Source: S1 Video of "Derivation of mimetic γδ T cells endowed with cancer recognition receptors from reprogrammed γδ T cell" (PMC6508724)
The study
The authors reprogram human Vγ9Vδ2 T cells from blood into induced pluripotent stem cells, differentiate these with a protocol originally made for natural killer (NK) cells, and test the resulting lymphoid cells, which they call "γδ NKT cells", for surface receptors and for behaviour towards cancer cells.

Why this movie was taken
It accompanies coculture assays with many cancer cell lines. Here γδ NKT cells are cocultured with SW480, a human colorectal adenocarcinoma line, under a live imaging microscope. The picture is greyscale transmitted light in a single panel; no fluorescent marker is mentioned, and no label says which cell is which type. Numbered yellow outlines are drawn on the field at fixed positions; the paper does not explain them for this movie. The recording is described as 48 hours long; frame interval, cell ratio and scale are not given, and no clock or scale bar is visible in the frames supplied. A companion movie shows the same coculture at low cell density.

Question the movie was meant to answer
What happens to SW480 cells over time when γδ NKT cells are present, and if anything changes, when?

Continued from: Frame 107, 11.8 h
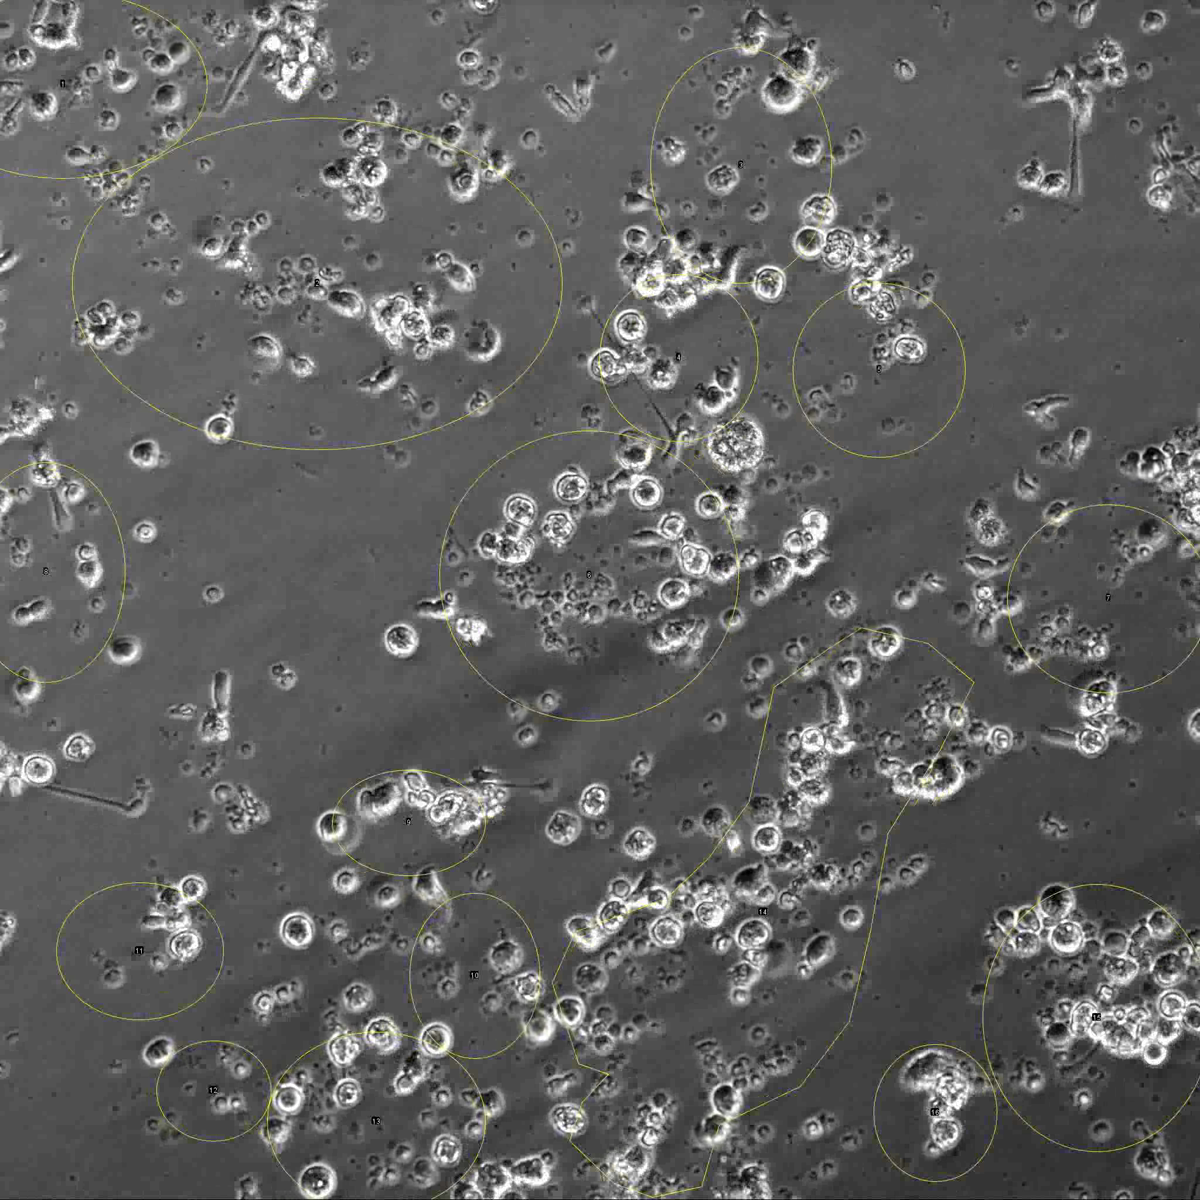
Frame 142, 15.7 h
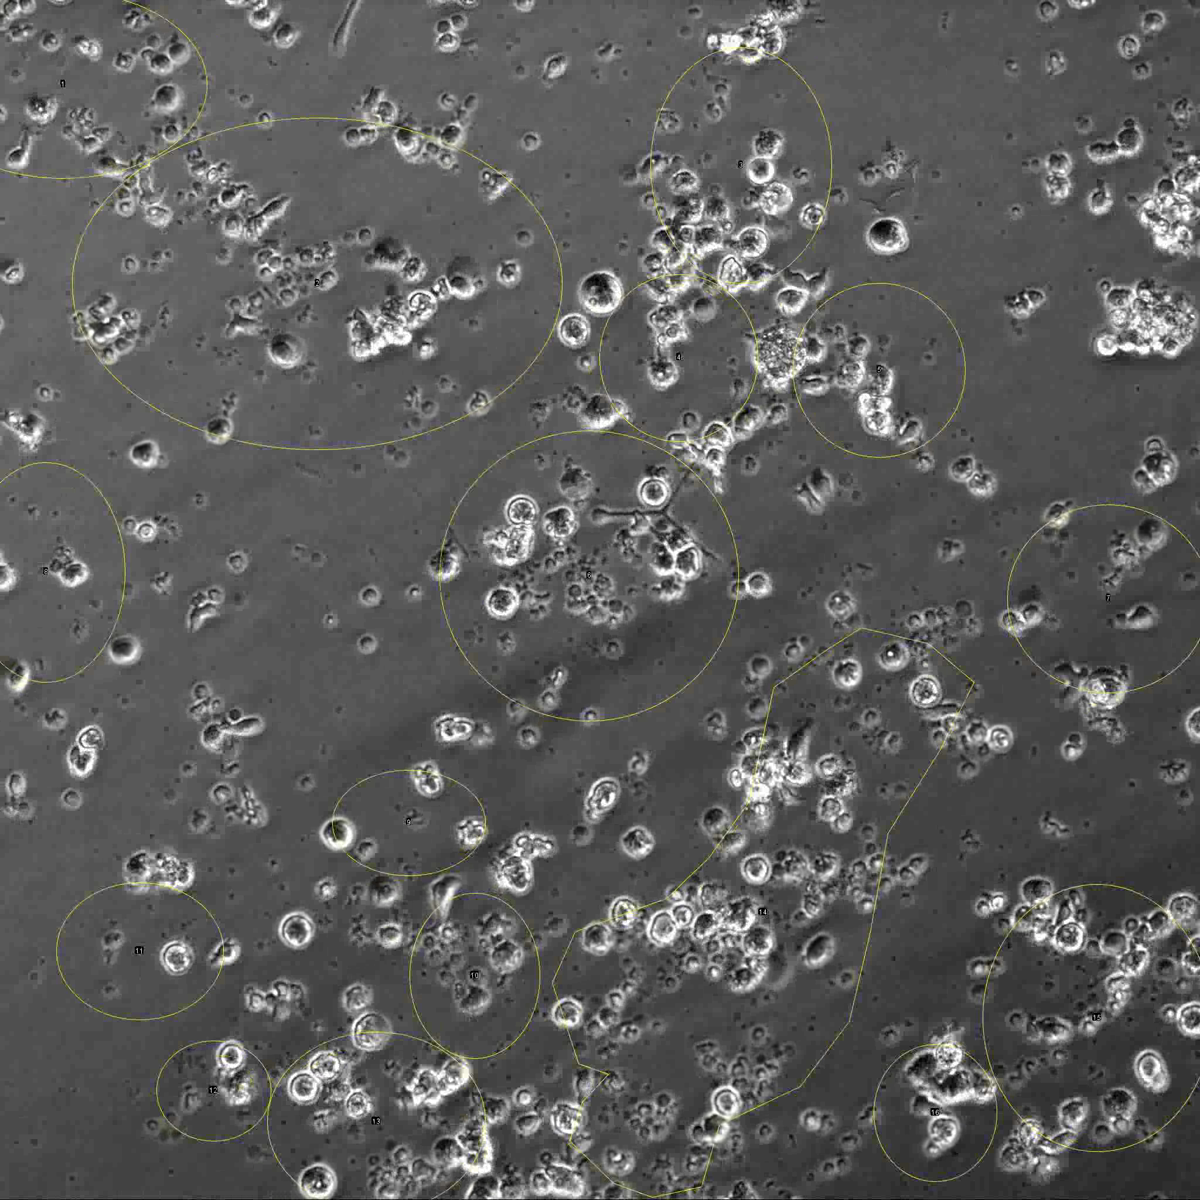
Detachment is now nearly complete: only the crescent in the small lower-right group still holds smooth tumour cells at 15.7 h. No SW480 island re-spreads, so over these four hours the tumour cells show no visible recovery, and loose material is mainly being regrouped. The crowd in the lower-right island disperses, the rosette's remaining string bends, splits and leaves its outline, and the clump above the right-hand island travels away. By 15.7 h compact granular aggregates sit near the right edge. They could hold tumour remains, γδ NKT cells or both. Many isolated round cells barely move, which again favours local traction over bulk flow.

Long shafts come and go beside clumps, and a branched one lies across the central island by 15.7 h. That turnover makes motile lymphoid cells more likely than fixed retraction fibres, although identity remains unproven.

Some bodies seem to be losing volume control. One round cell attached to a granular column at 15.0 h is isolated, larger and smoothly ballooned by 15.7 h, which fits secondary necrosis. By contrast a big granular sphere is carried toward the flat pair's former site with its size and bright rim almost unchanged, so it is being moved without visibly swelling or leaking.

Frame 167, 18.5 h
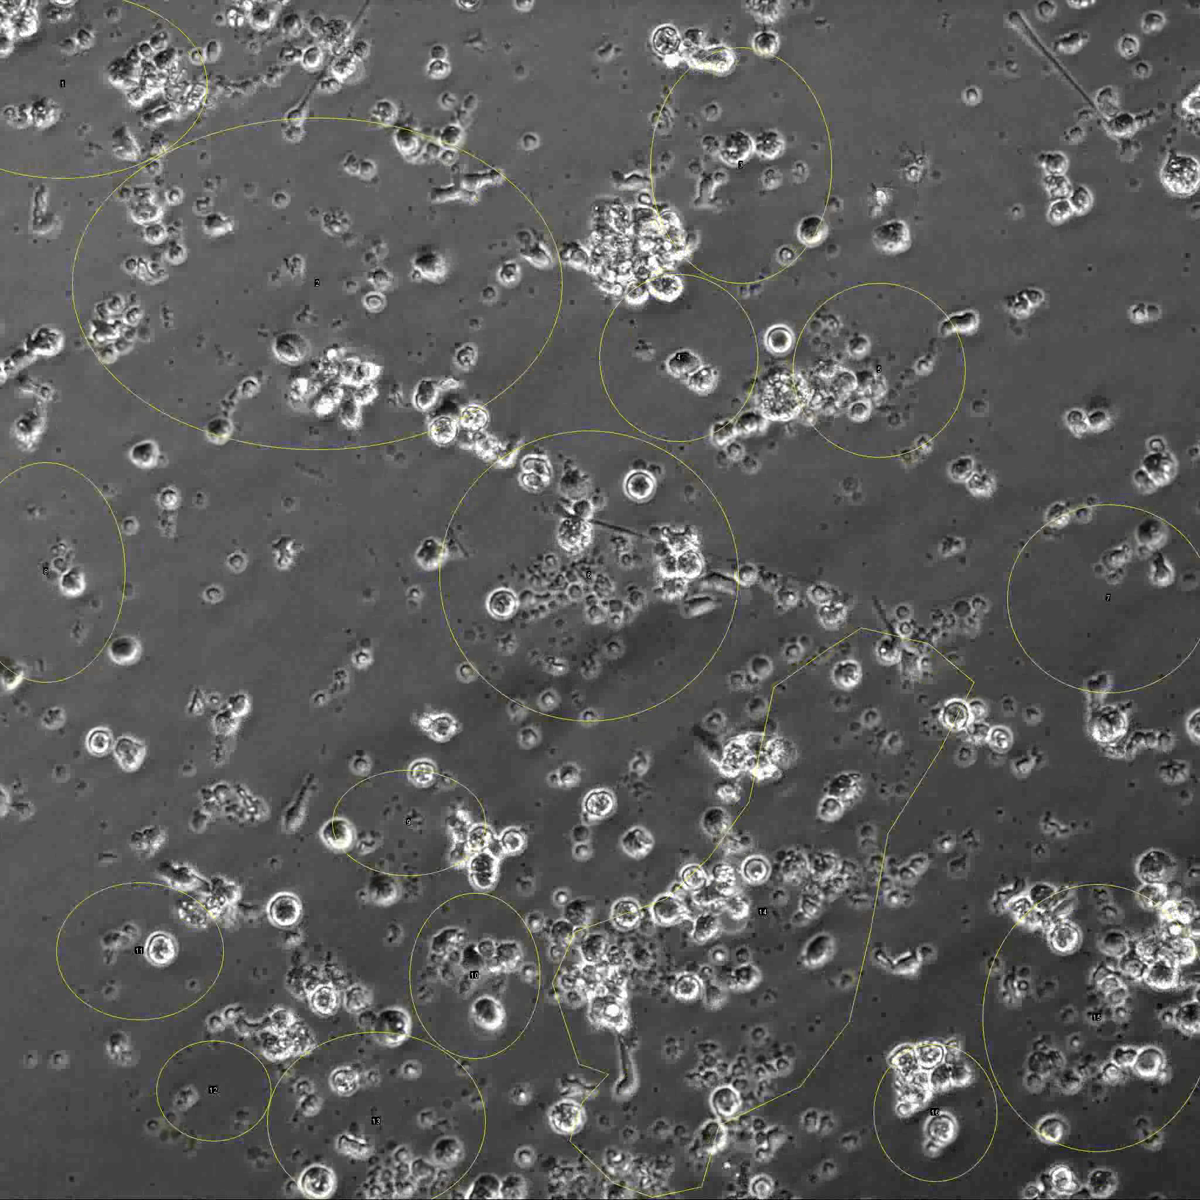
The last smooth SW480 remnant goes, and the dish moves from detachment to aggregation. The crescent in the small lower-right group becomes a compact granular clump by about 17.5 h, and still no SW480 island re-spreads. Between the two upper small islands, a scattered chain of cells condenses from about 16.6 h into a tight granular mass that shifts toward the large upper-left island. In that island a column rounds into a cluster, and by 16.6 h another large aggregate has appeared beyond its upper edge.

Below the central island, what looks like one clump wanders up, across and back down within two hours while nearby round cells stay put. That favours active pulling over steady drift. Shafts also turn over: one in the far-right island is visible at 18.0 h and gone by 18.5 h, consistent with motile lymphoid cells.

Activated T cells elsewhere aggregate with each other through LFA-1 and ICAM-1 (PMC6143661), so γδ NKT cells may form much of these clumps alongside tumour remains. The central island's granular carpet persists, so clearance is limited.

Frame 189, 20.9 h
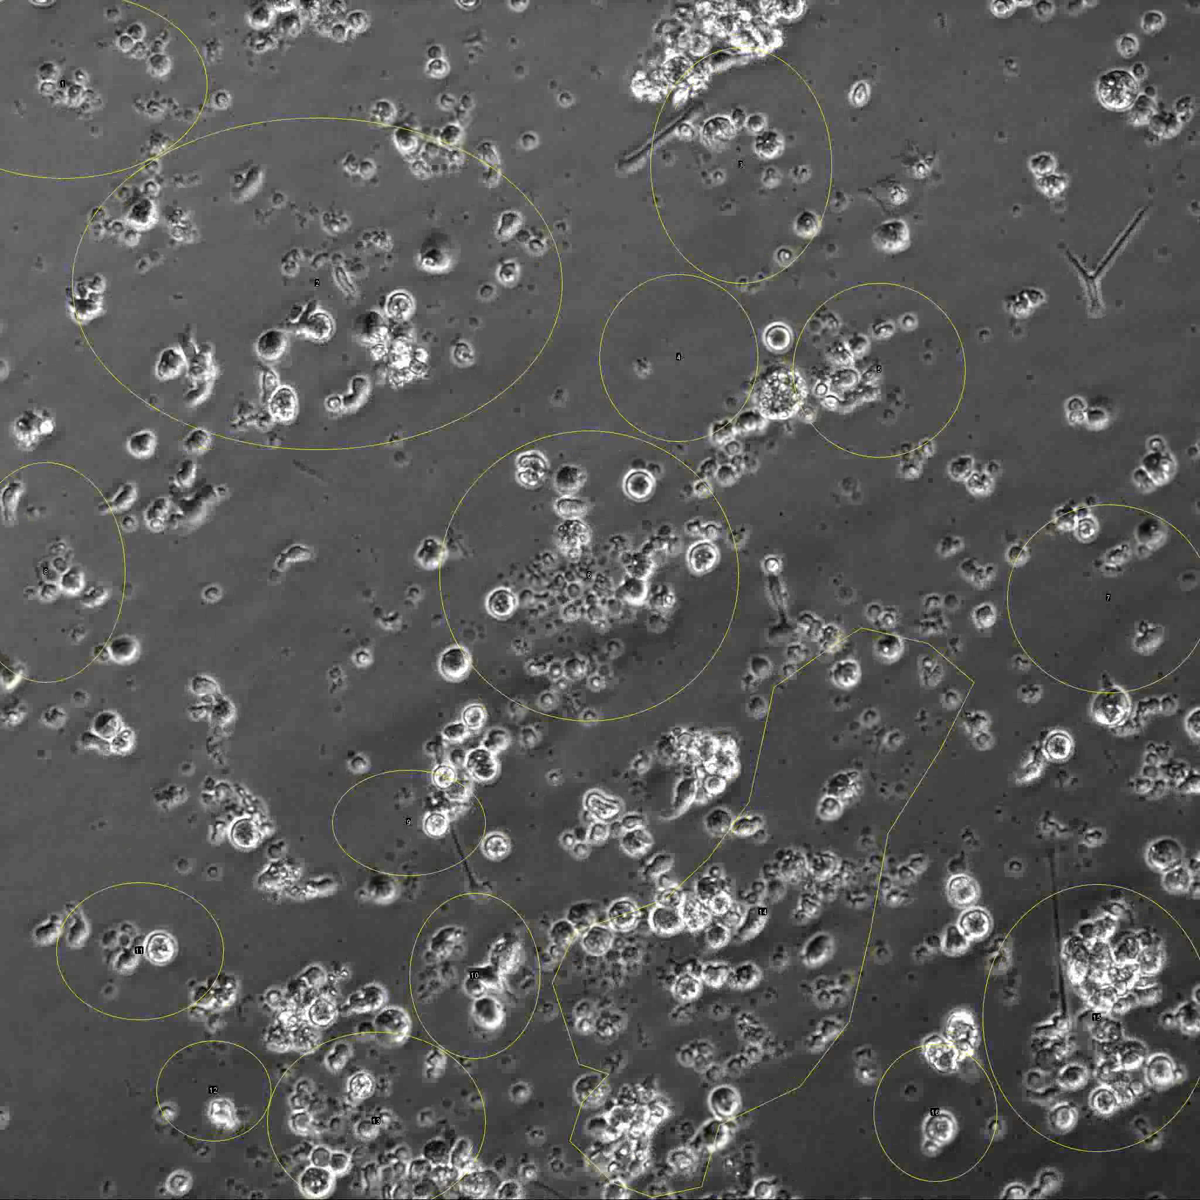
The loose cells keep sorting into mobile aggregates, and this clustering proves reversible. At the lower-right island, separate groups draw together by about 19.3 h. A compact mass then forms at the island's upper-left border and moves inside, and by 20.9 h a large rounded aggregate sits there. In the large upper-left island, a cluster gathers neighbouring cells until about 20.2 h, sprouts shafts and splits into smaller groups by 20.9 h. The mass between the upper small islands reaches the top edge by 19.3 h, crossing about four times the diameter of the big granular sphere in one interval of roughly ten minutes, while round cells beside its path stay still. Such a leap is quick for collective crawling, so a loosely held mass may also be nudged by fluid.

Assembly and break-up fit transient adhesion among motile γδ NKT cells, perhaps through LFA-1 and ICAM-1 as in other lymphocytes, with tumour remains carried along. A branched shaft appears in open space by 20.5 h without an obvious clump, which weakens the retraction-fibre reading.

The central granular carpet and several round cells barely move, so they are probably inert remains or inactive cells. No SW480 island re-spreads.

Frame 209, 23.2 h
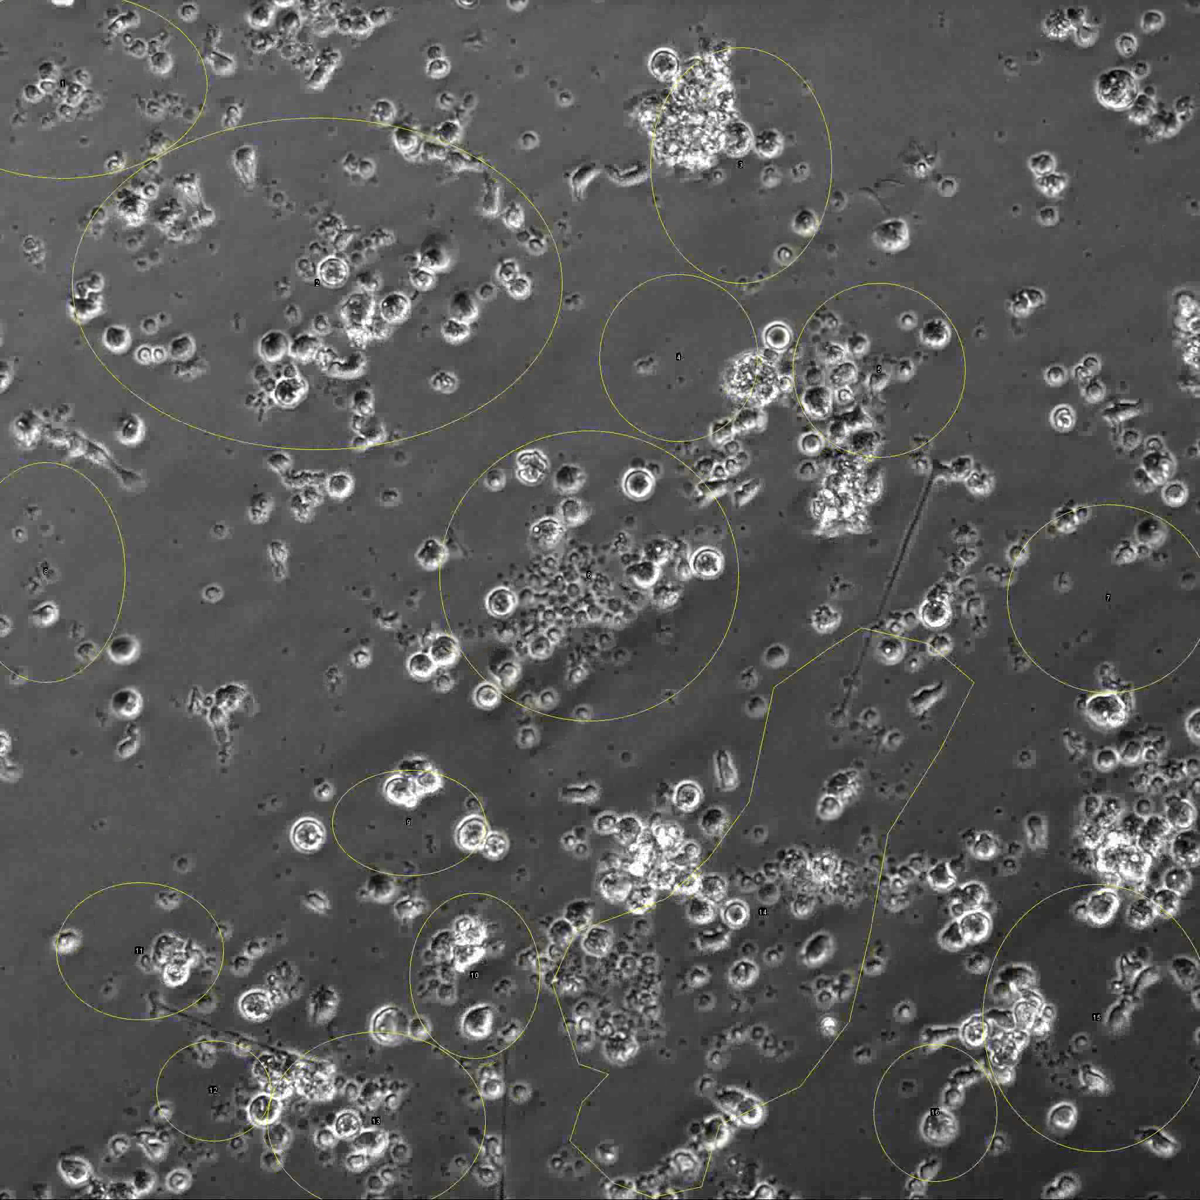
The loose cells are still regrouping, and the clusters roam as coherent bodies. At the lower-right island, the large aggregate drops toward the edge by 21.7 h, reverses, and by 23.2 h sits above its outline. The mass at the top edge partly leaves view, then returns. Between the central and lower islands, two clumps draw together by 22.4 h into one bigger mass that then moves up. These reversals, while single round cells and the central granular carpet barely move, again favour active traction by probable γδ NKT cells with reversible adhesion.

The branched shaft has become straight by 21.3 h and is gone by 22.4 h; a new one, several cell diameters long, appears by 22.8 h. That length is a poor fit for a whole crawling lymphocyte, so my earlier reading was too confident: membrane tethers or stretched debris are also possible.

No SW480 island re-spreads, and clearance stays limited.

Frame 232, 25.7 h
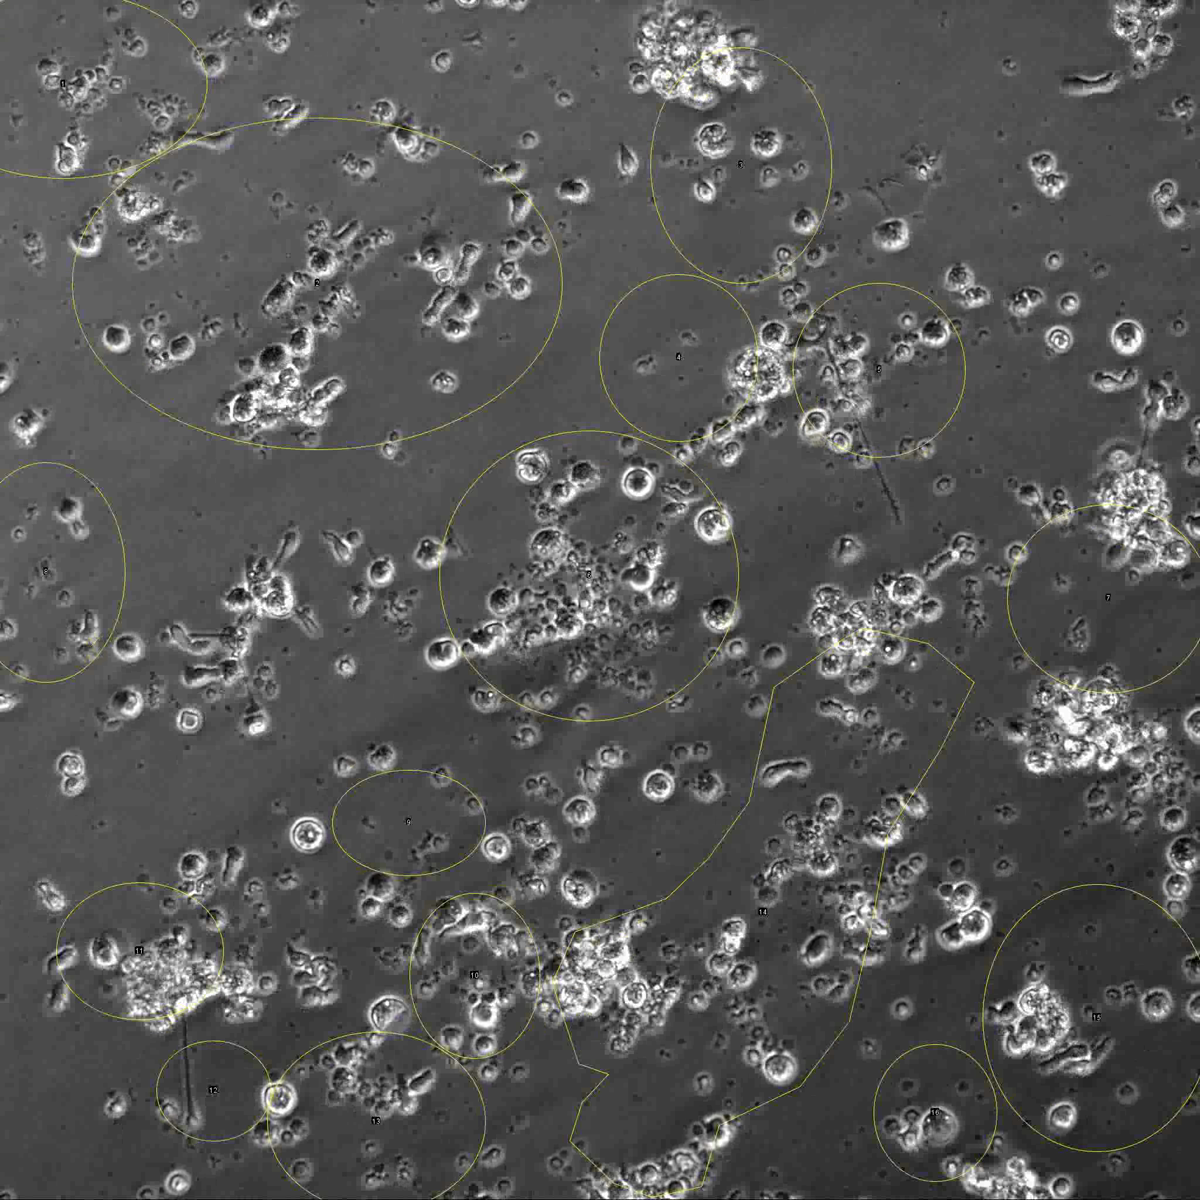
The loose cells keep cycling between compact clusters and single crawlers. Left of the central island a tight cluster has gathered by 24.8 h, then opens by 25.7 h into elongated cells pointing outward. Cells emerging from a cluster this way are probably γδ NKT cells that made only transient contacts.

Other clusters travel intact: the one below the right-hand small island creeps steadily down toward the lower island. The far-right aggregate appears to jump several cell diameters upward after 25.3 h, although its identity across that gap is uncertain.

Debris I called inert can be moved by these cells. In the lower island, one granular patch holds until about 24.8 h, when a roaming clump extends a shaft to it, then loosens and shifts; the clump itself settles over the other patch. Shafts linking clumps to small bodies appear and vanish within one or two frames, favouring stretched tethers over whole lymphocytes.

The central carpet persists, and no SW480 island re-spreads.

